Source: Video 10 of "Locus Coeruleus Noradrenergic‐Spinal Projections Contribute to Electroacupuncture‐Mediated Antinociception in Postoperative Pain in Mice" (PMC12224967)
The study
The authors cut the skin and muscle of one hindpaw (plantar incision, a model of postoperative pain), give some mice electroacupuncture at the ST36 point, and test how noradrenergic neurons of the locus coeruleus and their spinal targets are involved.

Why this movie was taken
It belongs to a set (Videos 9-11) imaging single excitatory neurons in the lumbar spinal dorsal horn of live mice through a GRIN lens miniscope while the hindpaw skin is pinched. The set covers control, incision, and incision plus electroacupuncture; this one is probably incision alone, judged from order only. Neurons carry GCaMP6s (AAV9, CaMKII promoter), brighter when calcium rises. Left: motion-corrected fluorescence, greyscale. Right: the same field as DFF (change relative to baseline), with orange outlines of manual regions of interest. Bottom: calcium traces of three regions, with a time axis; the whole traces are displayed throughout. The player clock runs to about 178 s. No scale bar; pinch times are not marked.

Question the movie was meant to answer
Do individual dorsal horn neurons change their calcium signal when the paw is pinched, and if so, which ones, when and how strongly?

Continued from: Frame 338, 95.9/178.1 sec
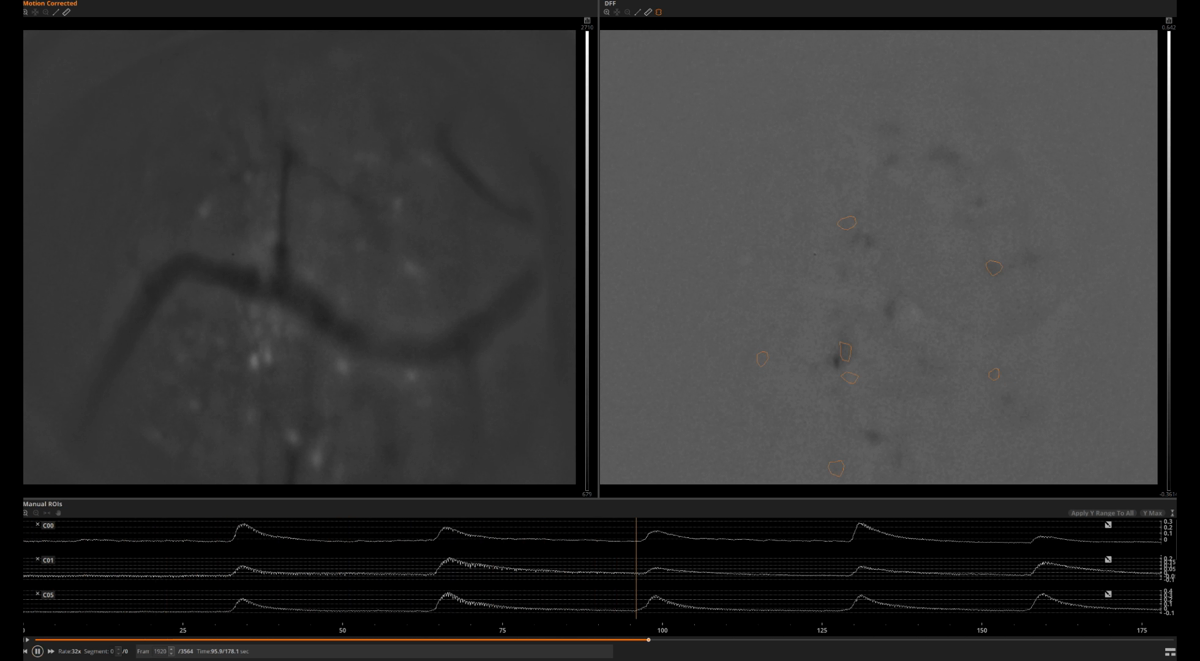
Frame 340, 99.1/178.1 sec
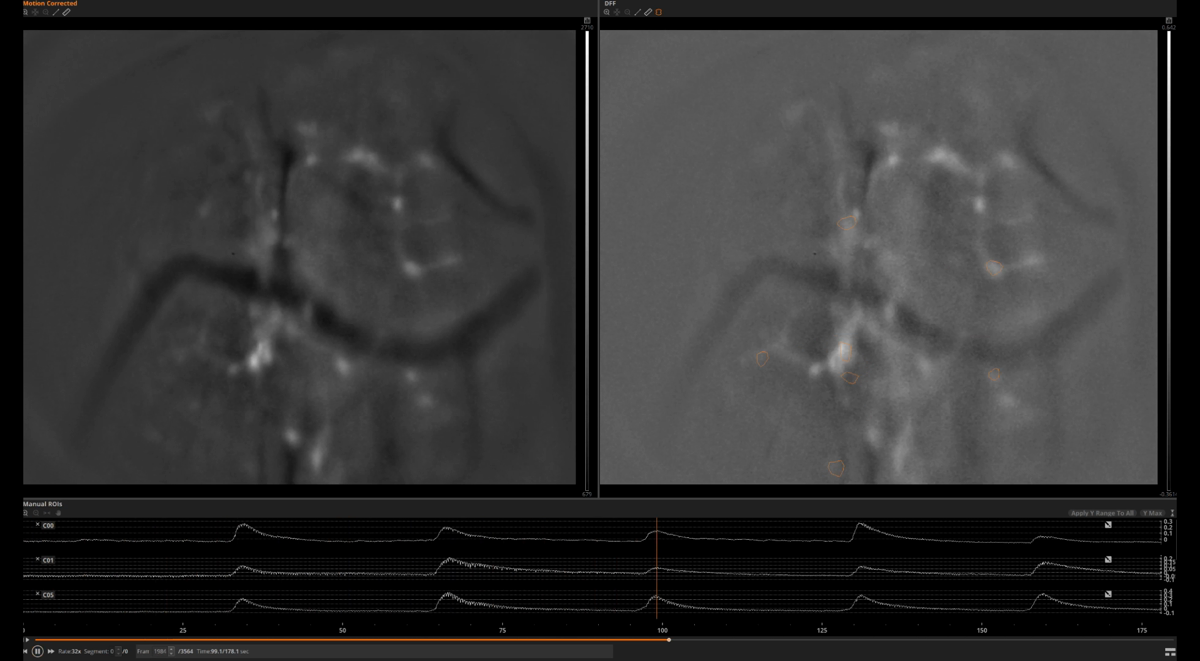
The dorsal horn network is now at or near the peak of its third shared response, about 2-3 s after onset, as expected if another pinch drives a fresh nociceptor volley. The branched outlined neuron lights up again with its processes and a chain of compact cells, and the formerly slow soma beside the paired regions goes from below baseline to among the brightest. The isolated cell and the edge cell, so clearly driven by the second volley, now stay quiet, the lower paired region does not brighten, and the outlined cell beyond the main vessel gains little. A compact cell against the thin vessel, which stayed dark through the first two responses, has begun to brighten. Recruitment is therefore selective and changes from response to response, as shifting pinch sites, force or inhibition would produce.

All three traces peak lower than in the second response, with C01 especially weak. The network therefore shows no progressive build-up; a lighter pinch, synaptic depression or stronger inhibition could explain this.

The vessels darken again although the traces stay smooth, and dark halos flank the brightest cells, as background filtering around bright tissue would produce; dilation remains possible.

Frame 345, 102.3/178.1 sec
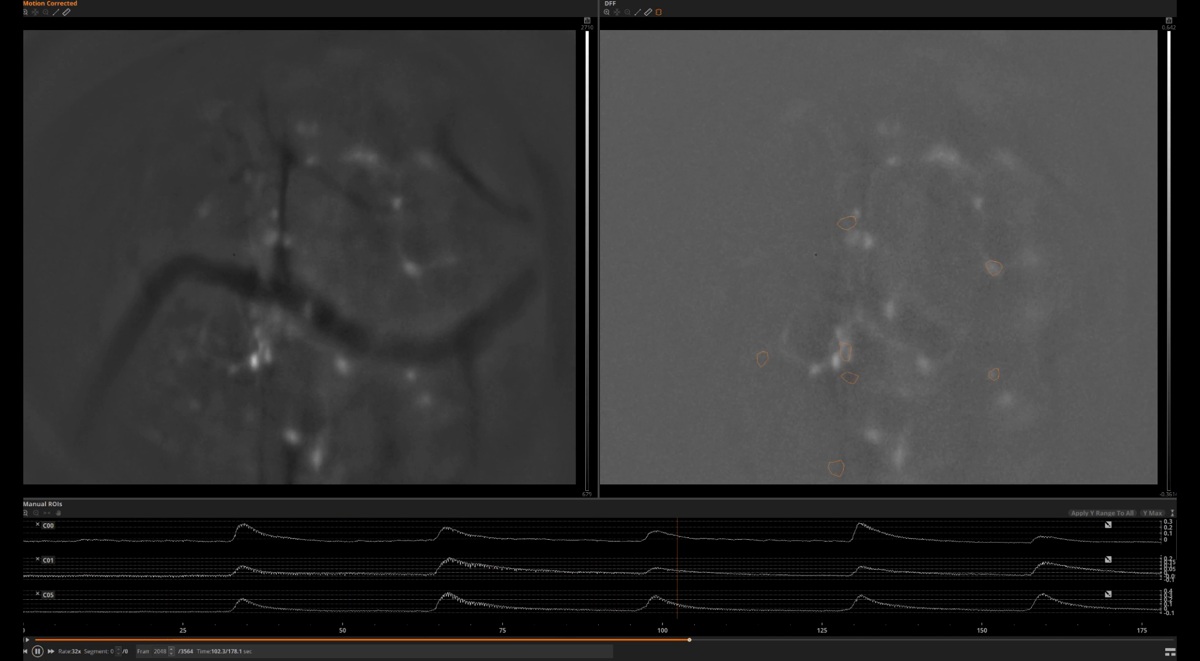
The dorsal horn network is switching off after its third response, losing its widespread signal before that of individual cells. The diffuse glow and long band dim sharply by about 101 s, and the branched neuron's process almost disappears by 102.3 s while its soma stays faintly lit. Compact somata beside the paired regions and around the main vessel remain distinct. As in the second event, this order fits synaptic drive ending, with thin processes clearing calcium faster than cell bodies. C00 and C05 are falling but not yet at rest, whereas C01 has little left to lose.

The formerly slow soma is again among the brightest, which suggests a recurring tendency to outlast its neighbours, though its final delay is not yet visible. Two cells near the thin vessel stand out as the haze clears. The one lying against the vessel, silent in the first two responses, is still brightening slightly while the traces fall, so it may be a late responder, although clearing haze could add to its gain.

The vessels lose their darkness in step with the haze, supporting a contrast effect tied to surrounding fluorescence, although brief dilation is not excluded.

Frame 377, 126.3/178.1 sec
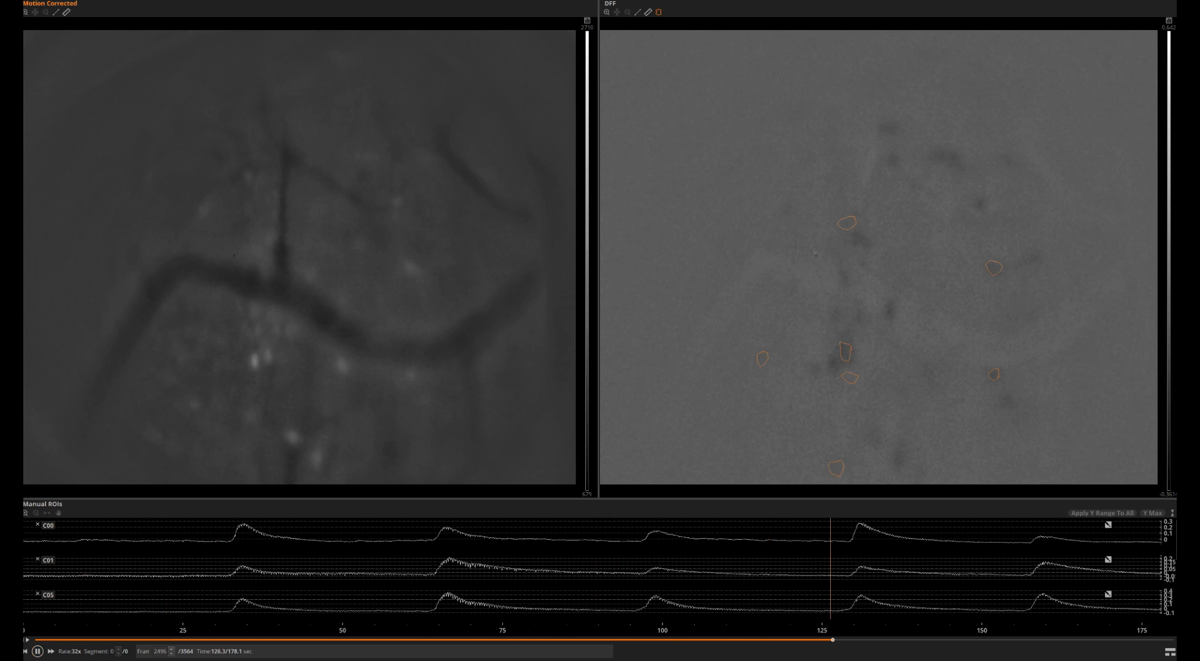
The dorsal horn network completes its recovery from the third response and is back at rest about 3 s before the fourth. Shutdown is staggered: by about 106 s the branched neuron has almost merged with background, while cells near the thin vessel, around the main vessel and beside the paired regions still glow. Most are gone by about 110 s, but the cell against the thin vessel declines more slowly and reaches background only near 118 s. C01 falls to half its peak in about 3 s, compared with about 7 s after the larger second response, as expected if less calcium entered or firing stopped sooner.

The formerly slow soma is already below baseline by about 110 s, before most neighbours. I would therefore withdraw the suggested recurring tendency to outlast them; its long glow after the first event was probably event-specific firing.

Other responsive somata darken gradually until 123-126 s, which suggests a small residual calcium or GCaMP6s tail, although slight movement, visible as vessel relief near 123 s, contributes. The traces stay flat at the end, with no sign of synchronous spontaneous firing between responses.

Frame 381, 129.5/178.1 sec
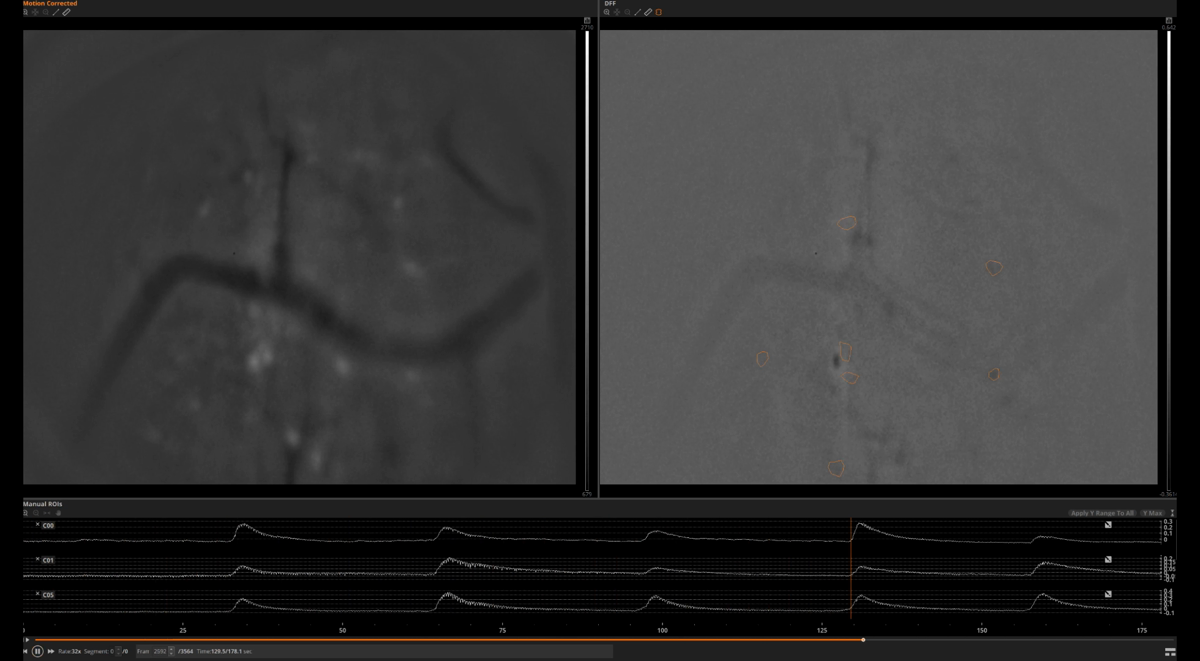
The dorsal horn network begins its fourth shared response at about 129.5 s, probably as another pinch sends in a nociceptor volley. C00, C01 and C05 are flat until the cursor reaches the foot of their upstrokes. The tissue brightens diffusely, most clearly in a faint band running past the paired regions and along the thin vessel, while no outlined soma yet stands out. As at the second onset, diffuse signal comes before distinct cell bodies, which fits early calcium entry in dendrites, axons or deeper cells.

The formerly slow soma instead appears as a sharp dark spot from about 128 s, when pale relief along the vessels shows slight tissue movement and the traces are still flat. Its resting darkness fits a whole-recording baseline, but the extra, sharp darkening is probably displacement, not falling calcium. At 64 s it was less dark and the vessels showed little relief.

Vessels already darken at this faint onset, again consistent with contrast against brightening tissue, though movement may contribute.

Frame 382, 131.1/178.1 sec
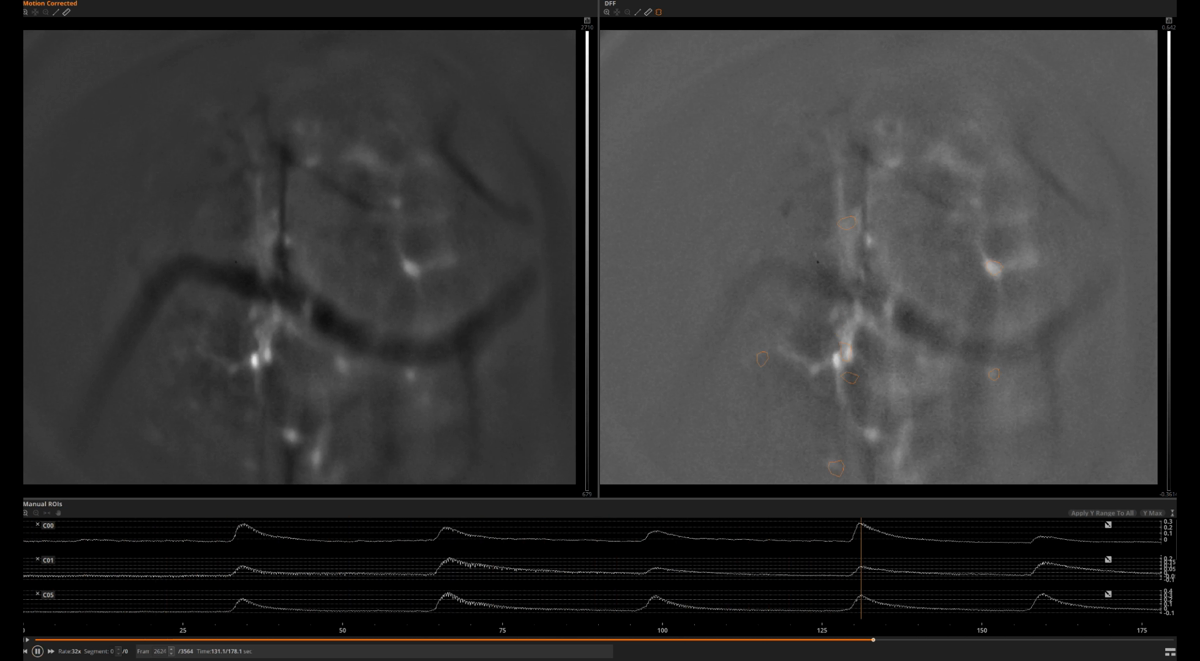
The dorsal horn network goes from the foot of its fourth response to about its peak within 1.6 s, as expected if a strong, synchronous nociceptor volley drives spiking. The branched neuron lights up with several processes, the upper paired region joins it, and the formerly slow soma becomes the brightest cell, with a beaded process, probably a dendrite, running away from the paired regions. The cell against the thin vessel, recruited since the third response, brightens too. The isolated cell stays quiet, the lower paired region does not brighten, and the outlined cell beyond the main vessel gains less than in the second response, so recruitment stays selective.

C00 reaches a peak at least as high as its first, while C01 and C05 stay below their second. The balance resembles the first response rather than the second, and the set of active cells is closest to that of the third. Pinches on slightly different skin could favour different receptive fields, though varying force or local inhibition could also shift it.

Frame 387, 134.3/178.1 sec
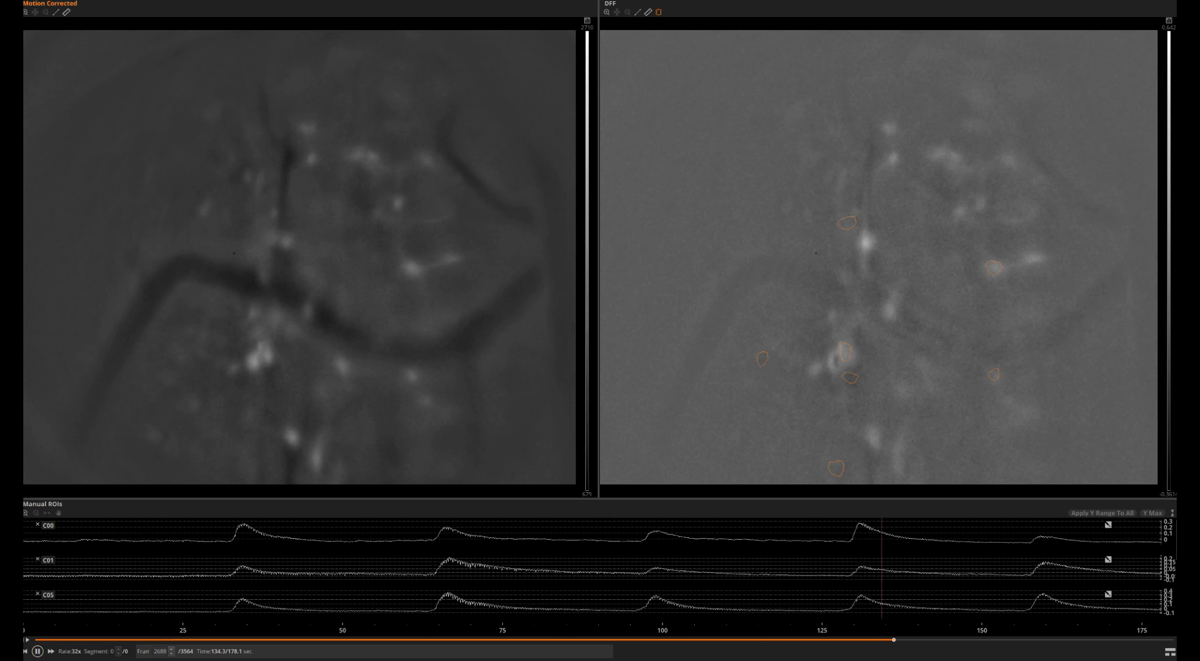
The dorsal horn network is switching off after its fourth response, and its cells do so on different schedules. By about 133 s the diffuse band along the thin vessel and the beaded dendrite beside the paired regions have largely faded, while compact somata persist, as expected if synaptic drive has ended and thin processes clear calcium first. C00, C01 and C05 are all falling but not yet at rest.

A cell against the thin vessel, just before it meets the main vessel, instead brightens through 133 s and is the brightest in DFF at 134.3 s. That favours a late responder, perhaps recruited polysynaptically, over the simple unmasking I allowed after the third response, though background filtering could still contribute.

The formerly slow soma changes from a solid bright spot to a ring, possibly calcium signal in cytoplasm around an indicator-poor nucleus, or a slight shift against its baseline. The branched neuron dims, but a compact spot at the end of its side process outlasts it, so that spot may be a neighbouring cell.

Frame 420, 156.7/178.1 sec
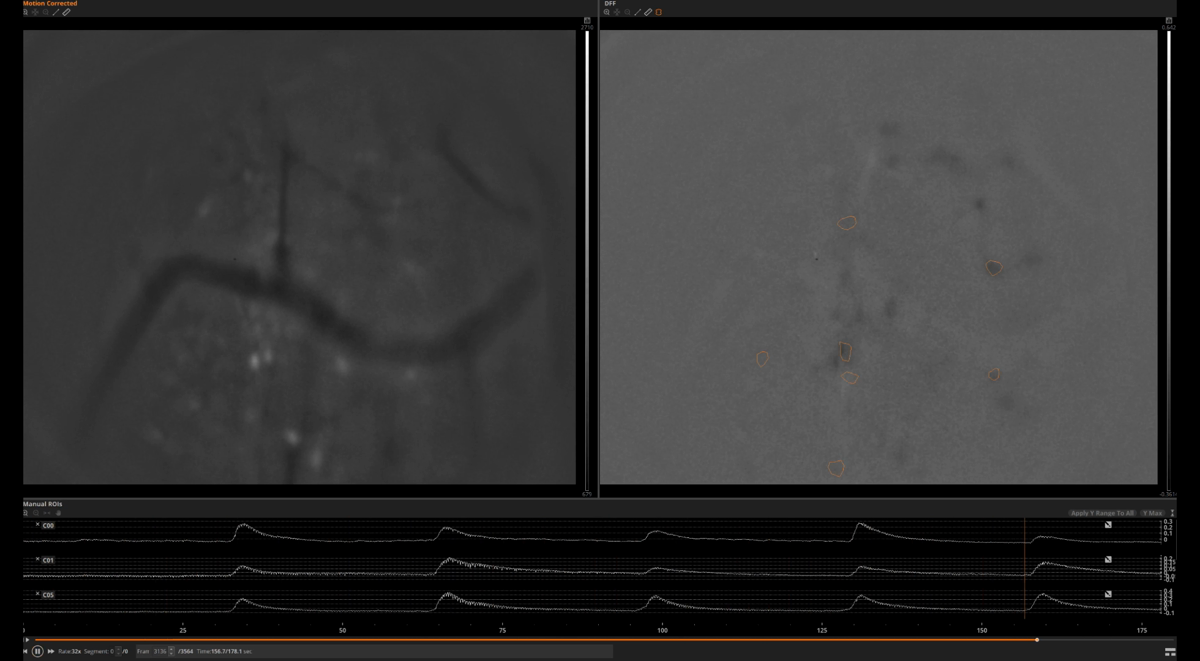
The dorsal horn network completes its recovery from the fourth response and is at rest about a second before the fifth. Shutdown is again staggered: by about 138 s the branched neuron has almost merged with background, while the late-brightening cell against the thin vessel stays brightest. That cell needs about 9 s to lose half its signal, compared with 3-5 s for C00, C01 and C05; it is faint by 145-149 s and reaches background only near 155 s. GCaMP6s decay alone should not differ so much between neighbours, so prolonged firing or slower calcium clearance probably contributes; persisting after the haze has cleared further argues against simple unmasking. A cell beyond the main vessel, near the edge cell, fades on a similarly slow schedule.

C00, C01 and C05 return to a flat baseline, with no sign of synchronous spontaneous firing.

The formerly slow soma turns sharply dark near 153 s, when pale relief appears along the vessels, then partly softens as the relief fades. As at 129.5 s, slight movement therefore deepens its darkness on top of the whole-recording baseline.

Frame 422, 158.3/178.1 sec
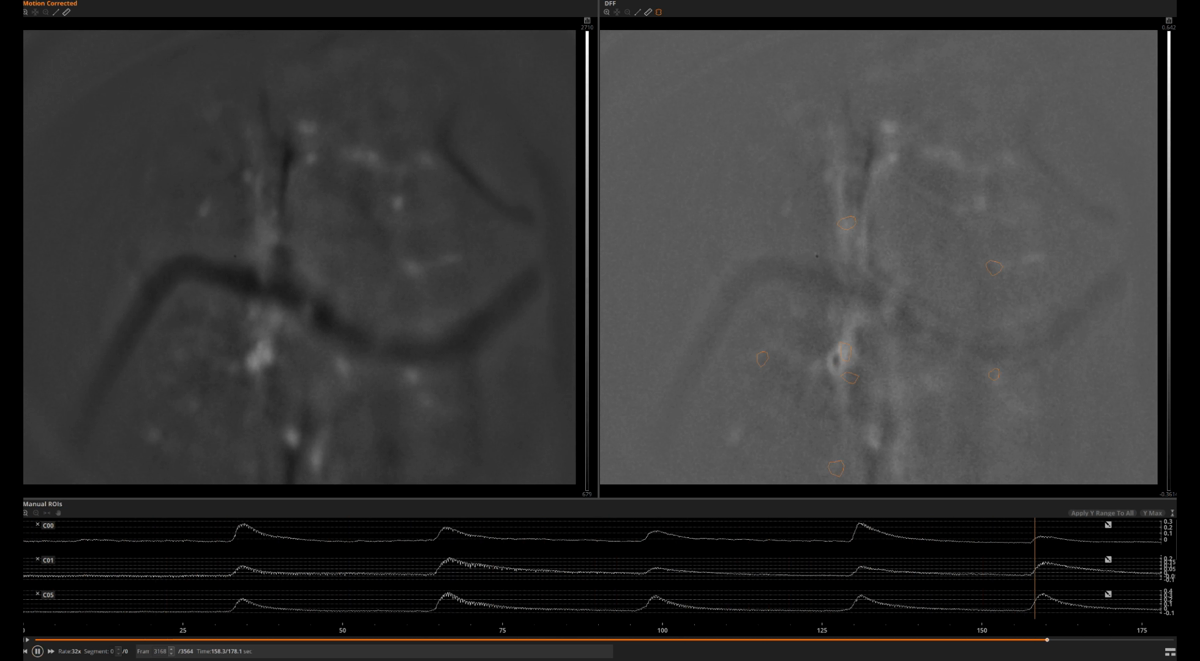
The dorsal horn network enters its fifth shared response, as another pinch-driven nociceptor volley would produce. C00, C01 and C05 have all left baseline and are still rising at 158.3 s. The signal is strongest in the diffuse bands along the thin vessel and past the paired regions, interrupted where the main vessel crosses. The upper paired region brightens with them. The branched neuron's soma barely gains and only its process shows faintly, unlike at 131.1 s.

C00 is heading for a low peak, its smallest, while C01 and C05 climb more strongly. In that balance the response recalls the second, but the isolated cell and lower paired region, which lit up then, stay quiet, so the network is not simply returning to an earlier pattern. Each volley engages a partly different set of cells rather than steadily sensitising or running down. Different pinch sites or forces, or shifting local inhibition, could select them. C00 very probably reports the branched neuron, whose signal has risen and fallen with it through all responses so far.

The formerly slow soma has a dark core inside a bright ring, so surrounding processes may be responding before it; an indicator-poor nucleus or slight displacement could look the same.

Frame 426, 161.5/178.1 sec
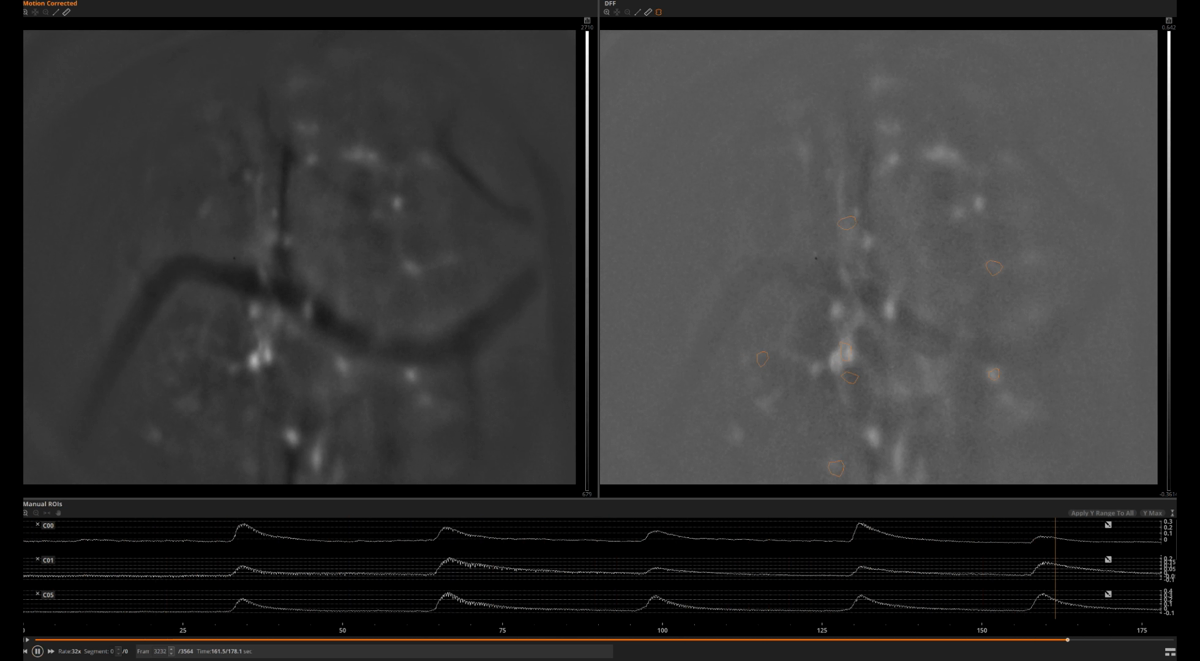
The dorsal horn network peaks in its fifth response at about 160 s, then begins to shut down. By 161.5 s the diffuse bands along the thin vessel fade, while compact somata around the main vessel and beside the paired regions persist, again as expected if synaptic drive ends and thin processes clear calcium first.

Recruitment overall is closest to the third response, but individual cells have been re-weighted. The outlined soma across the main vessel from the branched neuron, weaker in the third and fourth responses, now brightens clearly and stays lit, whereas the branched neuron's soma gains only about a third of what it did at 131 s. The first mirrors C01, strong in the second and fifth responses and still elevated now; the second mirrors C00. C05 follows the upper paired region in the same way. Those traces very probably belong to these three regions, so the changing balance reflects different neurons being driven, perhaps from different receptive fields, though varying force or inhibition remains possible.

The formerly slow soma's dark core has filled in by 161.5 s, which favours delayed somatic calcium over a permanently indicator-poor nucleus, although a return from slight displacement could look similar.

